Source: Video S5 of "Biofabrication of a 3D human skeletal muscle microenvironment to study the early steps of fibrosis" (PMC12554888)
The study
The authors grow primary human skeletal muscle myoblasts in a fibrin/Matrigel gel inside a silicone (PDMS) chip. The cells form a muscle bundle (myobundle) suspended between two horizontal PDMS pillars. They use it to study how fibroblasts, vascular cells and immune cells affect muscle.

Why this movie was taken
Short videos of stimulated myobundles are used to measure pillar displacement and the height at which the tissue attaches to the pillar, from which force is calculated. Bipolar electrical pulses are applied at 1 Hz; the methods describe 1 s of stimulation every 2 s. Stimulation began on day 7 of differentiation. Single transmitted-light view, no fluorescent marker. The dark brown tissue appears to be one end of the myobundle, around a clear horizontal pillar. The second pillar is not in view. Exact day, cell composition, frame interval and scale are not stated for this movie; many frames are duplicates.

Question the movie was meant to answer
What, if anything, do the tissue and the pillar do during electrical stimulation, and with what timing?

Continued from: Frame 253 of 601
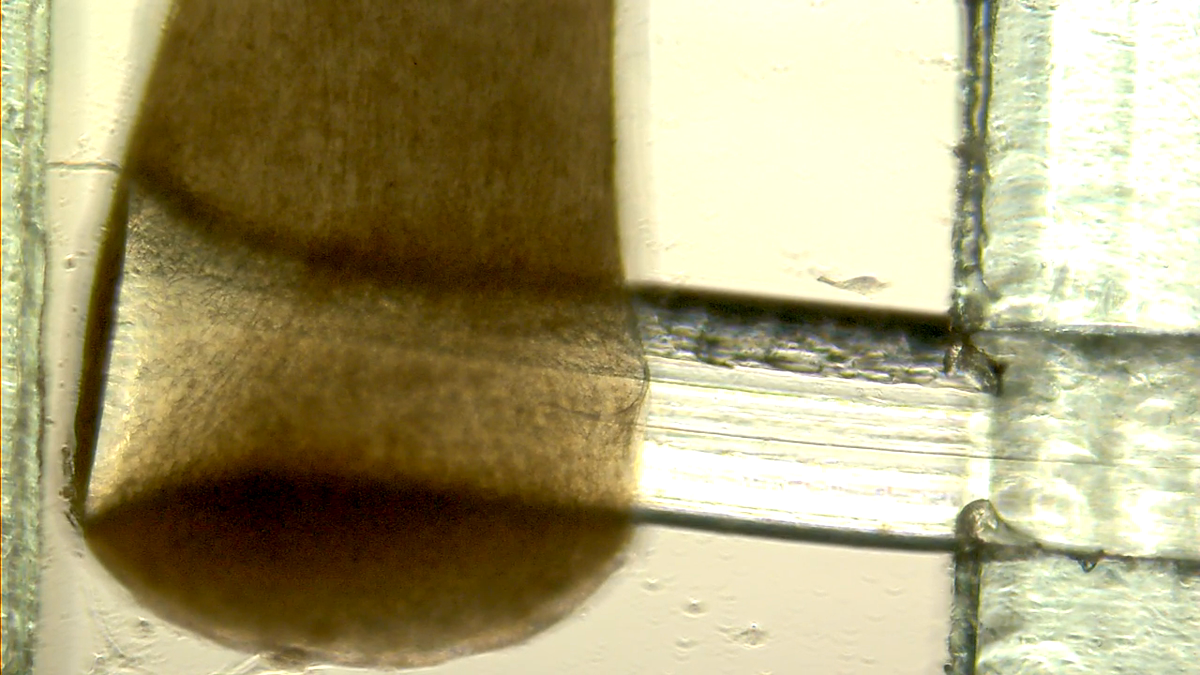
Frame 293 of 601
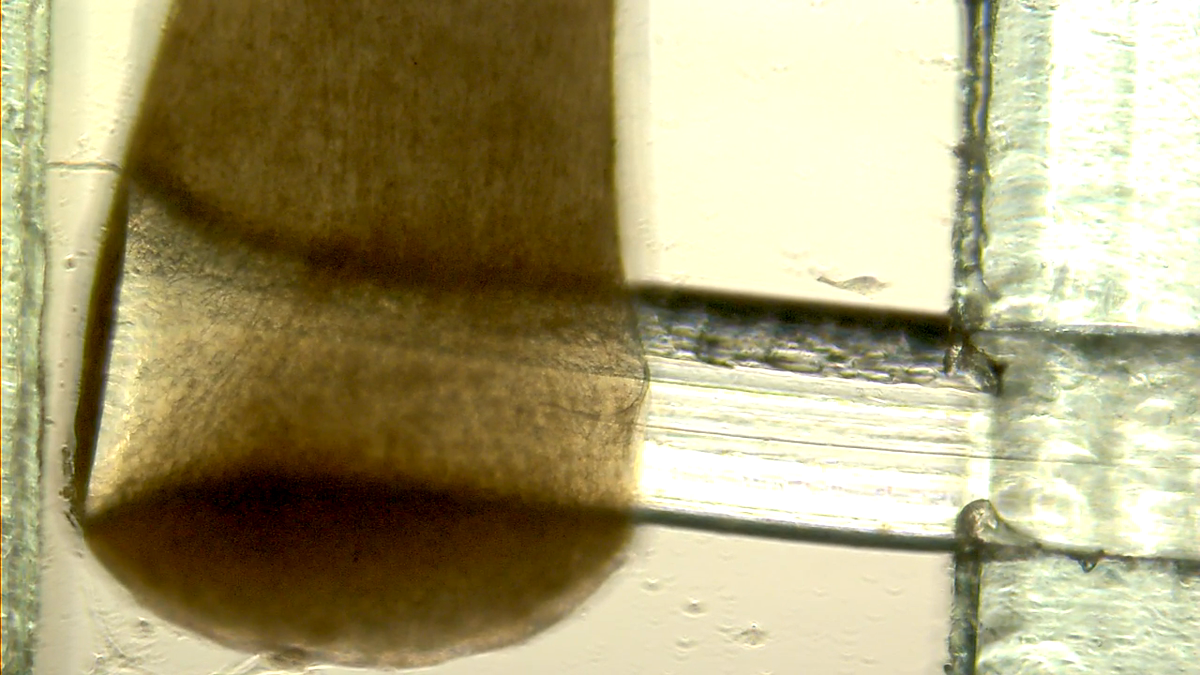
The myobundle twitches a fifth time, on the predicted beat, then relaxes. It is at rest through frame 261. By frame 263 the pillar's free end, the rounded cap and the fanned cells and matrix have already covered more than half the pull toward the bundle's body, with the peak at frame 265. Half the pull is lost by frame 271, about a third is left at frame 273 and under a tenth at frame 277. The fixed base is still throughout.

Five equal pulls with four equal intervals of about 62 frames make one contraction per trigger the best reading. The study labels this recording as 1 Hz stimulation. If one cycle is 1 s, the pull takes roughly 0.1 s, half-relaxation a little under 0.1 s and nine-tenths of the recovery about 0.2 s, plausible for a skeletal muscle twitch.

The resting bend is regained, with no slip or contracture.

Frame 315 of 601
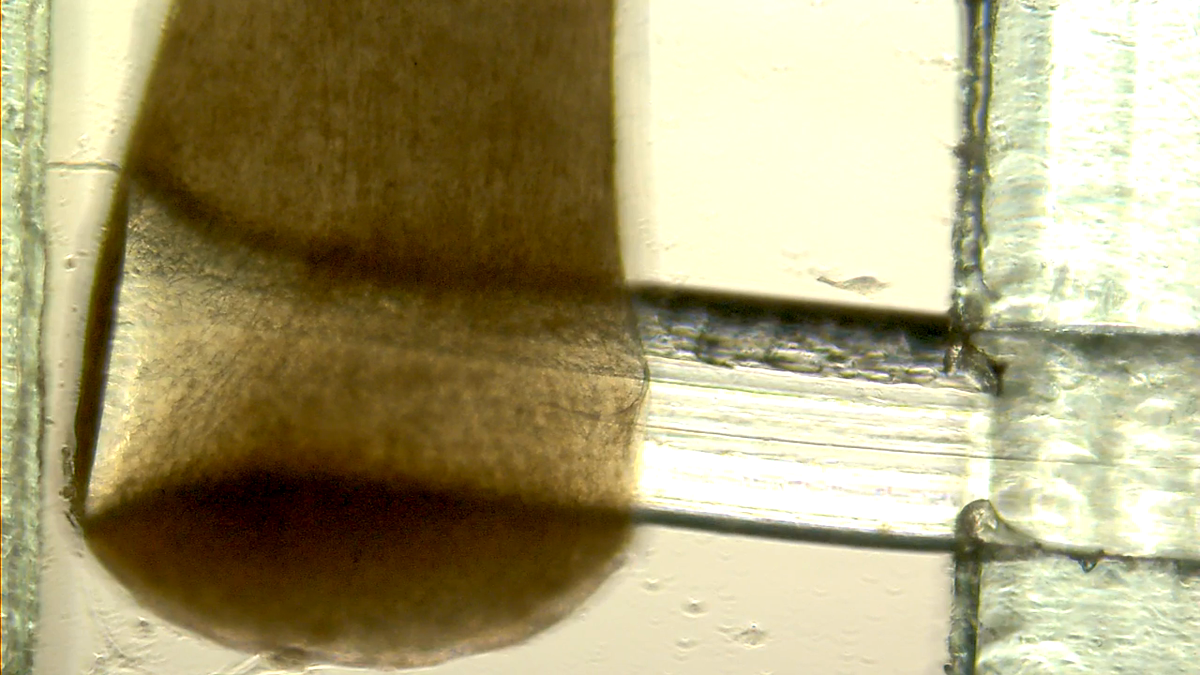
The myobundle is resting between contractions. The last 2% of the fifth twitch fades by about frame 309, and the pillar's free end, the rounded cap and the fanned cells and matrix then hold still.

The tissue has now completed the same cycle of contraction, recovery and rest five times. Calcium has probably been cleared and the cross-bridges released well before the next activation, as expected for separate twitches rather than a fused, tetanic contraction. The pillar settles to the same bend each time, so repeated activity has left no contracture, creep or slip at the attachment.

At the roughly 62-frame spacing, another twitch is due near frame 324. Its absence there would weaken the case for pacing.

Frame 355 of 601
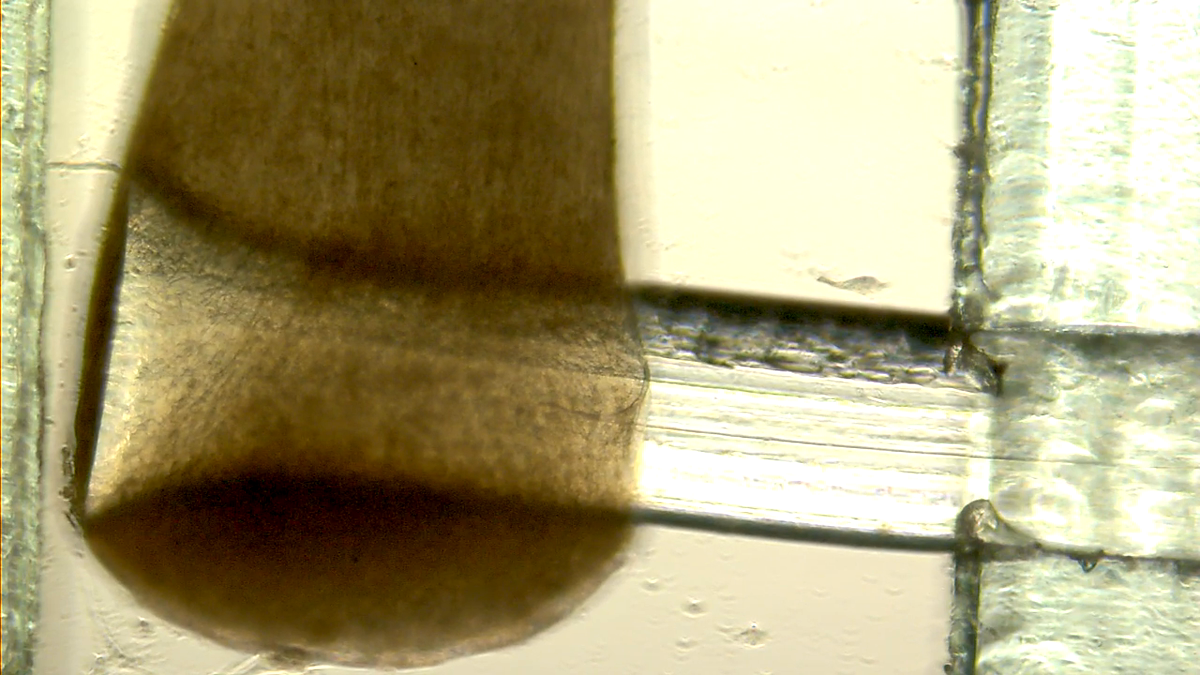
The myobundle twitches a sixth time, on the predicted beat. It is at rest at frame 321. By frame 325 the pillar's free end, the rounded cap and the fanned cells and matrix are well displaced toward the bundle's body, with the peak at frame 327 and the fixed base still. A third of the pull remains at frame 333, about an eighth at frame 337 and 2 to 3% at frame 355.

The early recovery contains one abrupt step, just after frame 329, about twice as large as in the other twitches. The recording probably skips a moment there, so this is not evidence of faster muscle relaxation.

Six twitches give five intervals of 61 to 62 frames. Such regularity favours pulse pacing over spontaneous firing, although no pulse is marked. The pull is the same size each time to within a few percent, so the myotubes regain excitability and probably reload their calcium stores fully, with no fatigue or summation.

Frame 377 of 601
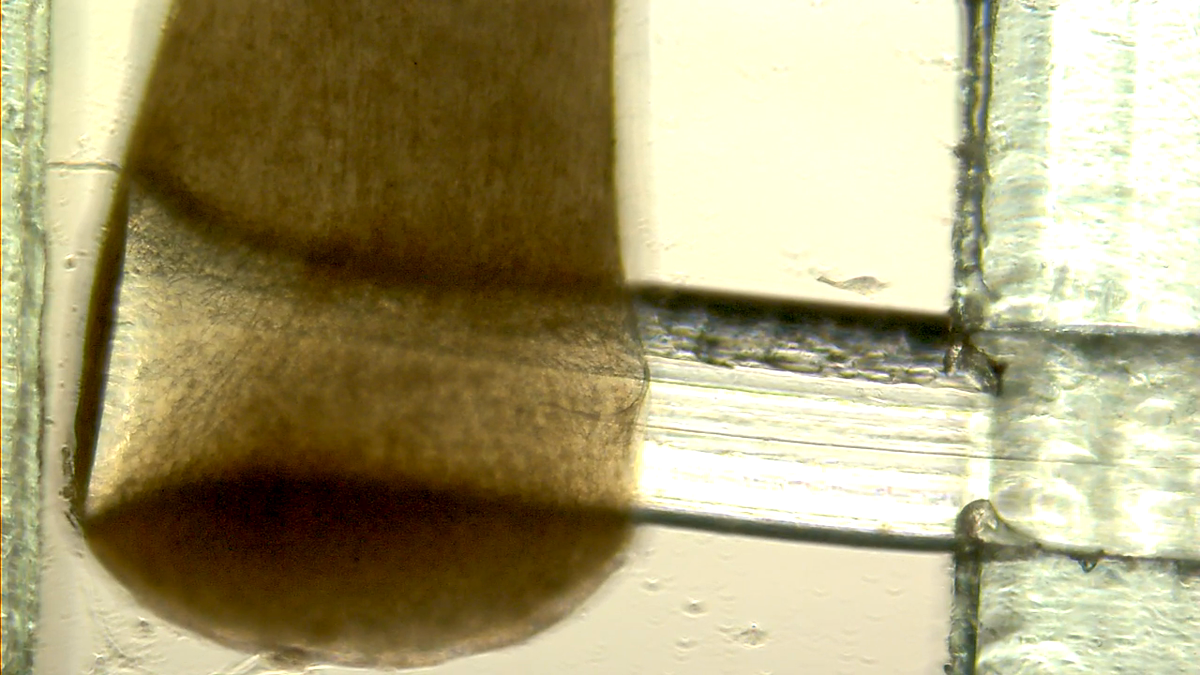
The myobundle rests through this interval, as it has after every twitch. The last 2 to 3% of the sixth pull fades, and by about frame 375 the pillar's free end, the rounded cap and the fanned cells and matrix hold one position. The myotubes add no visible force to the standing tension, and the twitch has left no contracture, creep or slip.

The continued silence fits a muscle that contracts only when triggered.

The protocol's 1 s of stimulation every 2 s leaves two time scales possible: one pulse per second, as the recording is labelled, or one pulse every 2 s, which would double the estimated twitch duration. The beats have come evenly, with no missing one between them, so the movie does not show a gap from stimulation being switched off and on within a faster train.

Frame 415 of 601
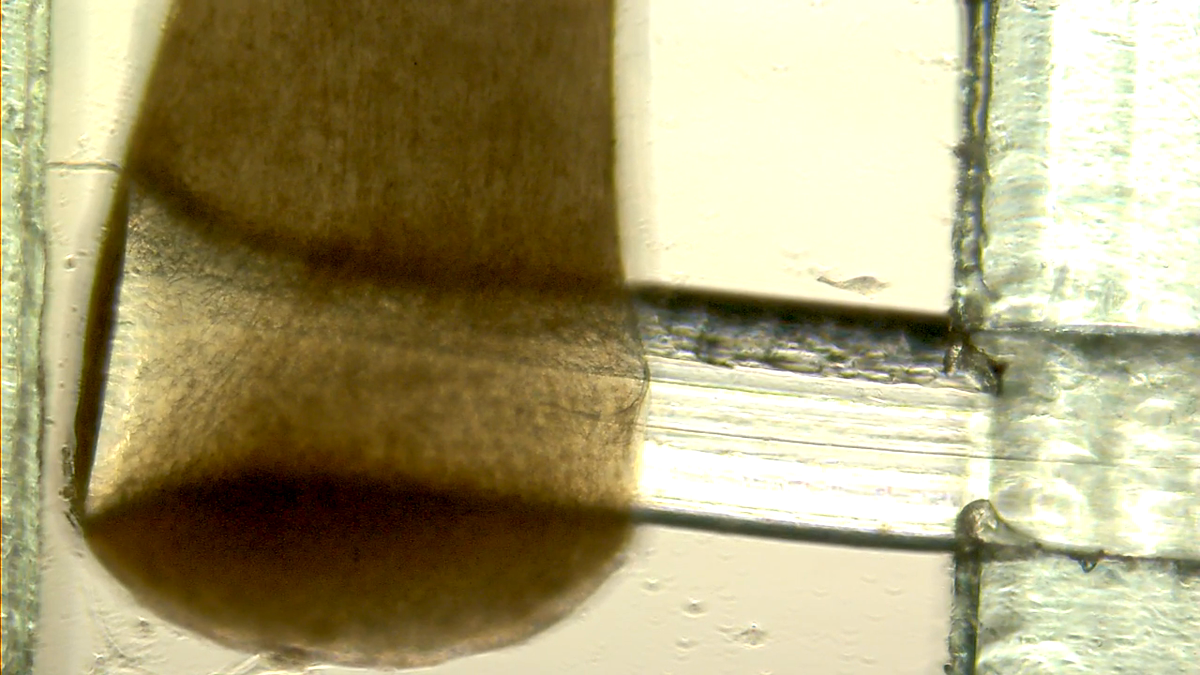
The myobundle twitches a seventh time, again on the rhythm. It is still at rest at frame 383. By frame 385 the pillar's free end, the rounded cap and the fanned cells and matrix have covered most of the pull toward the bundle's body, and they peak at frame 387 with the fixed base still. Half the pull remains at frame 393, about an eighth at frame 399 and 3% at frame 415.

This interval is two frames shorter than the others, as expected if the recording skipped a moment during the previous recovery, so it does not show the rhythm quickening. The peak is the same size as before, with no sign of fatigue, summation or slip.

The fanned tissue and cap move and rotate largely as a unit with the pillar, whereas the striated shaft moves less than the pillar beside it, so the tissue between them shortens by about 1%. Most of the force therefore probably comes from aligned myotubes in the shaft, while the tissue around the anchor passes it on, somewhat like a tendon.

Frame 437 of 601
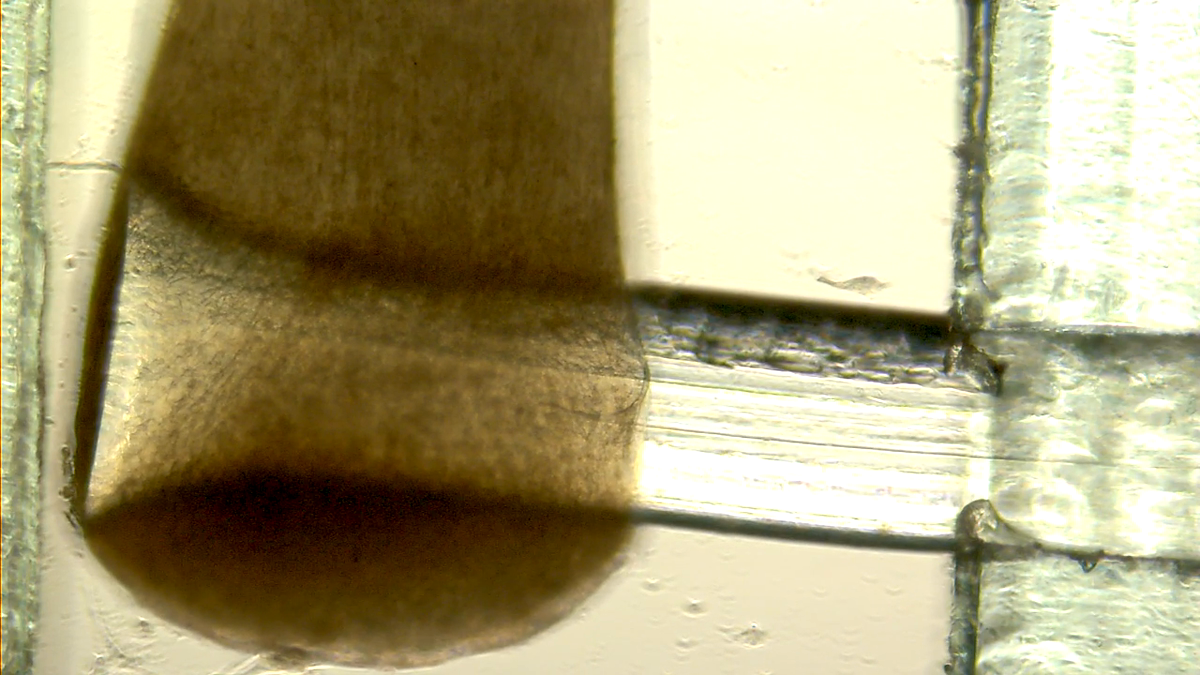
The myobundle is resting between contractions. The last 3% of the seventh twitch fades, and by about frame 437 the pillar's free end, the rounded cap and the fanned cells and matrix have reached their resting positions. The myotubes add no visible force to the standing tension, and the pillar keeps its resting bend with no contracture, creep or slip.

This probably reflects myotubes that are relaxed and excitable but not being triggered, with calcium held in the sarcoplasmic reticulum. There is no extra, off-beat contraction, which modestly supports pacing, although it cannot identify the stimulus. At the same spacing, the next pull is due near frame 446; its presence or absence will be a stronger test than this pause.

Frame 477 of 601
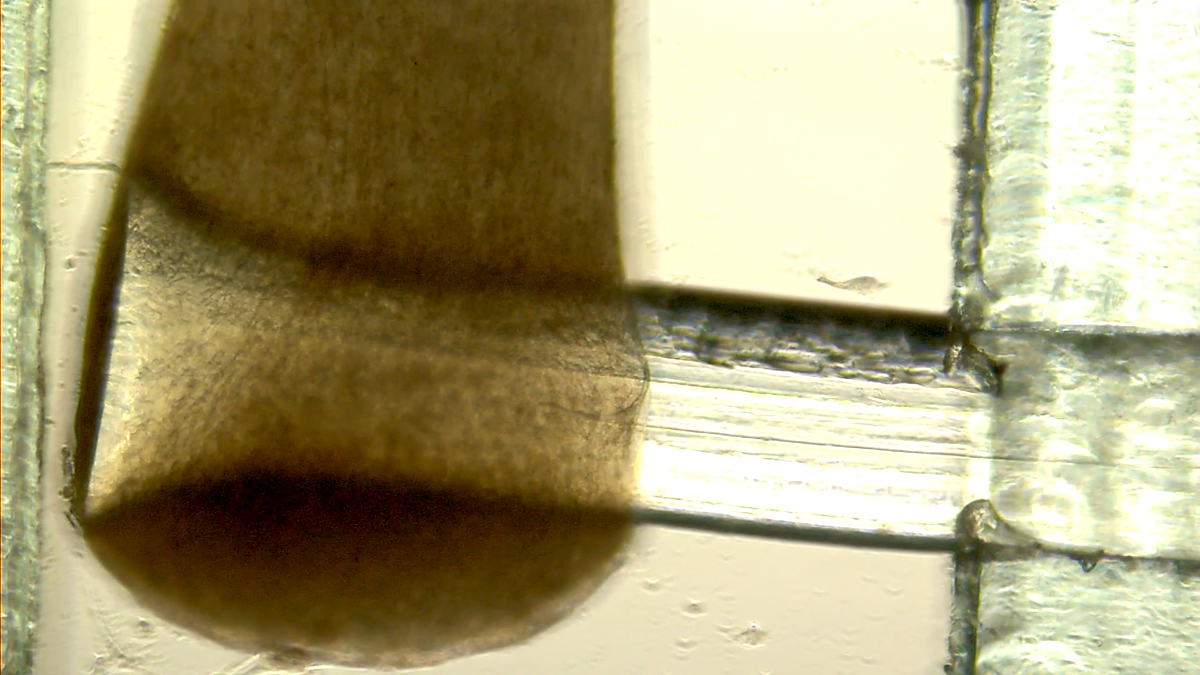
The myobundle twitches an eighth time, at the predicted moment, then relaxes. The pull has just begun at frame 445. The pillar's free end, the rounded cap and the fanned cells and matrix peak at frame 449, displaced toward the bundle's body with the fixed base still. Half the pull remains at frame 455, about a tenth at frame 461 and 3% at frame 477.

The interval is again about 62 frames. This regularity strengthens the case that each pulse triggers one contraction, although the stimulus itself remains unseen.

The pull is as large as the first one. The myotubes probably restore excitability and calcium stores during each long rest, and the pillar regains the same bend without visible fatigue, contracture or slip. The next twitch is due near frame 508.

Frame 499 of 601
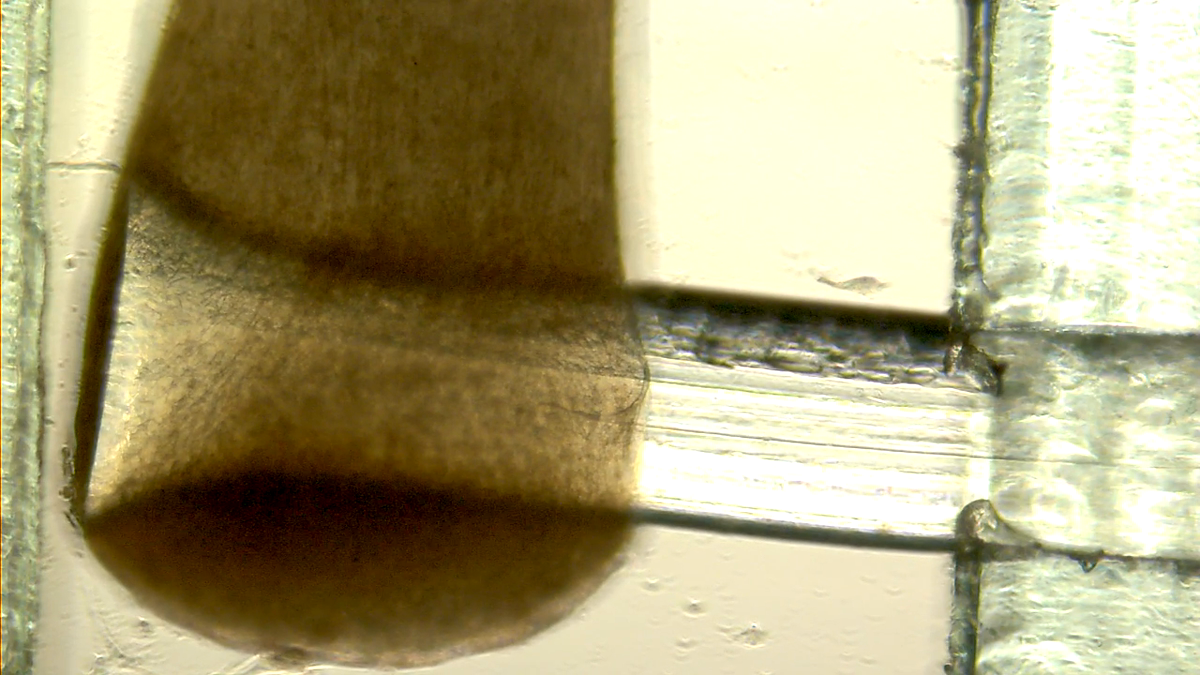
The myobundle rests after its eighth twitch. The last 3% of the pull fades, and by about frame 497 the myotubes add no visible force to the standing tension. The pillar's free end, the rounded cap and the fanned cells and matrix then hold still.

Because the pillar settles to the same bend after each twitch, the passive load from compacted matrix and cell traction appears unchanged by repeated contraction. Each twitch can therefore be measured as a brief, added displacement from a stable resting position, with no visible slip of the attachment to alter the force calculation.

No off-beat contraction appears, which fits relaxed myotubes waiting for a trigger. The pause falls before the next pull expected near frame 508, so it does not test the rhythm further.

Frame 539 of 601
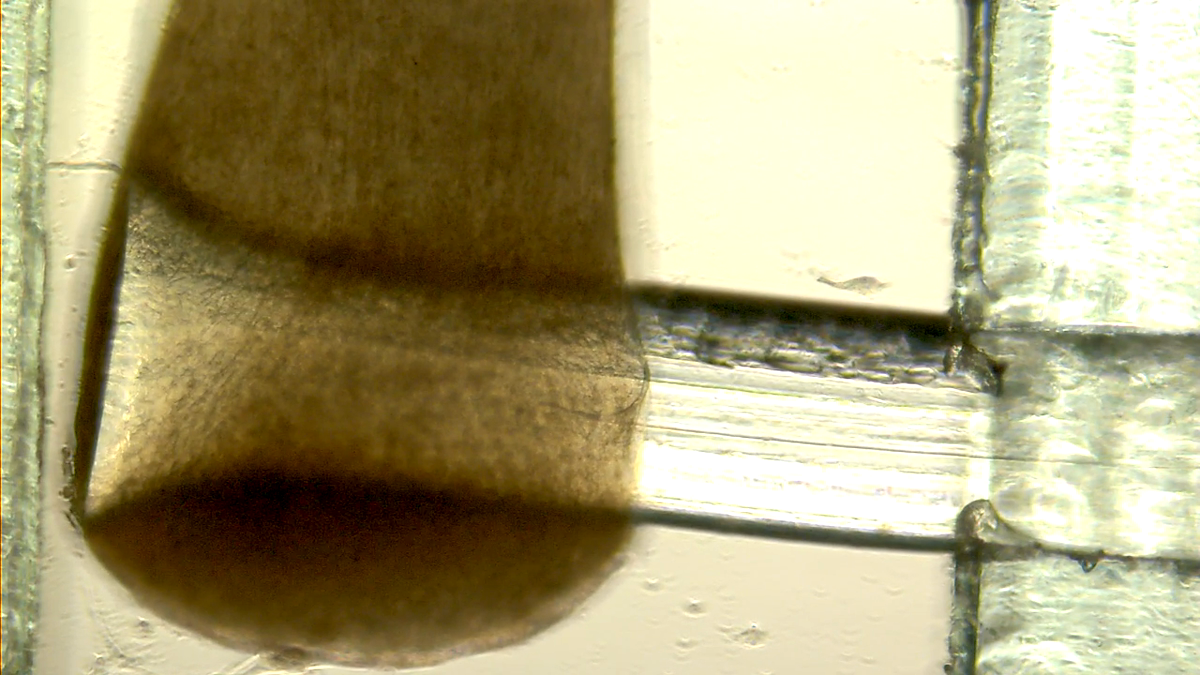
The myobundle twitches a ninth time, on the beat predicted from the earlier cycles, then relaxes. It is at rest at frame 505. The pull begins by frame 507 and peaks at frame 511, with the pillar's free end, the rounded cap and the fanned cells and matrix shifted together toward the bundle's body and the fixed base still. Nearly half remains at frame 517, about a tenth at frame 523 and 3% at frame 539.

Nine twitches now follow one another about 62 frames apart, with one pull per cycle. The myotubes are probably being recruited together by each pulse, then clearing calcium and regaining excitability well before the next. The equal pull and recovered bend again argue against fatigue, contracture or slip.

The recording's 1 Hz label would make each cycle 1 s. The spacing in frames alone cannot confirm this, because one pulse every 2 s would look the same. The next pull is due near frame 570.

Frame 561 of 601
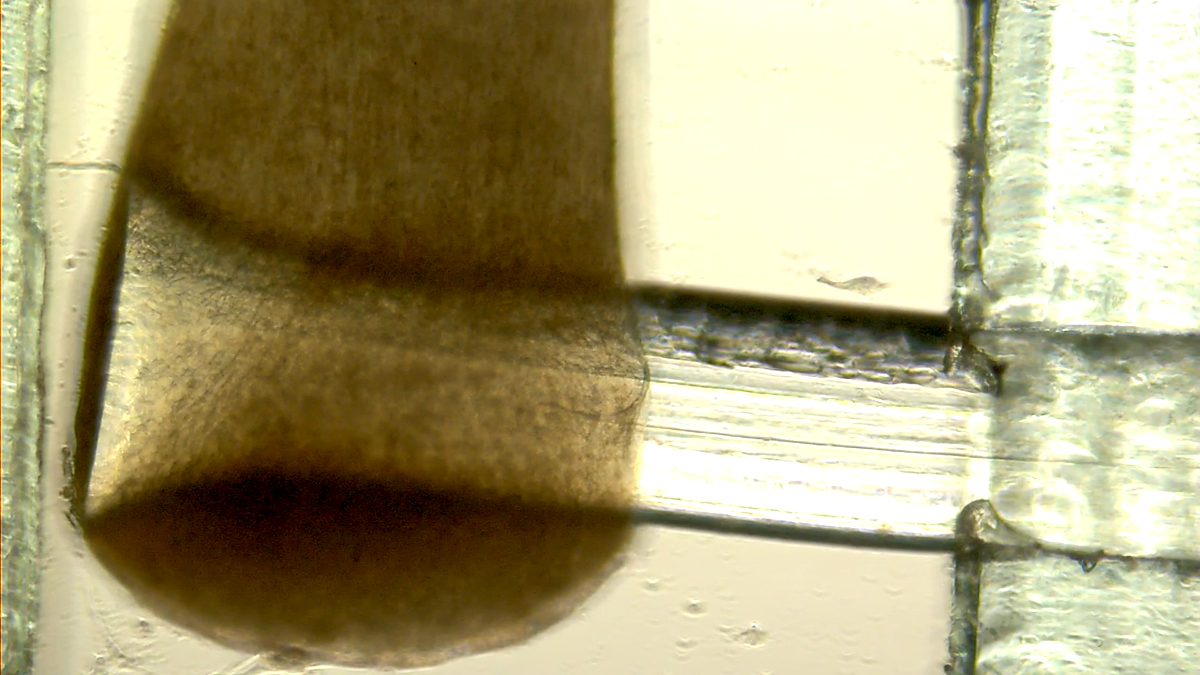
The myobundle rests after its ninth twitch. The last 3% of the pull fades to about 1%, and the pillar's free end, the rounded cap and the fanned cells and matrix otherwise hold still.

The muscle spends most of each cycle relaxed: about 17 of every 62 frames pass between the start of a pull and its return to a tenth of the peak. Calcium has probably been cleared and few cross-bridges remain active, leaving compacted matrix and cell traction to hold the pillar's bend. No delayed second contraction appears, which fits one brief response per trigger rather than repeated firing.

The pause ends before the pull expected near frame 570, so it neither strengthens nor weakens the case for pacing.

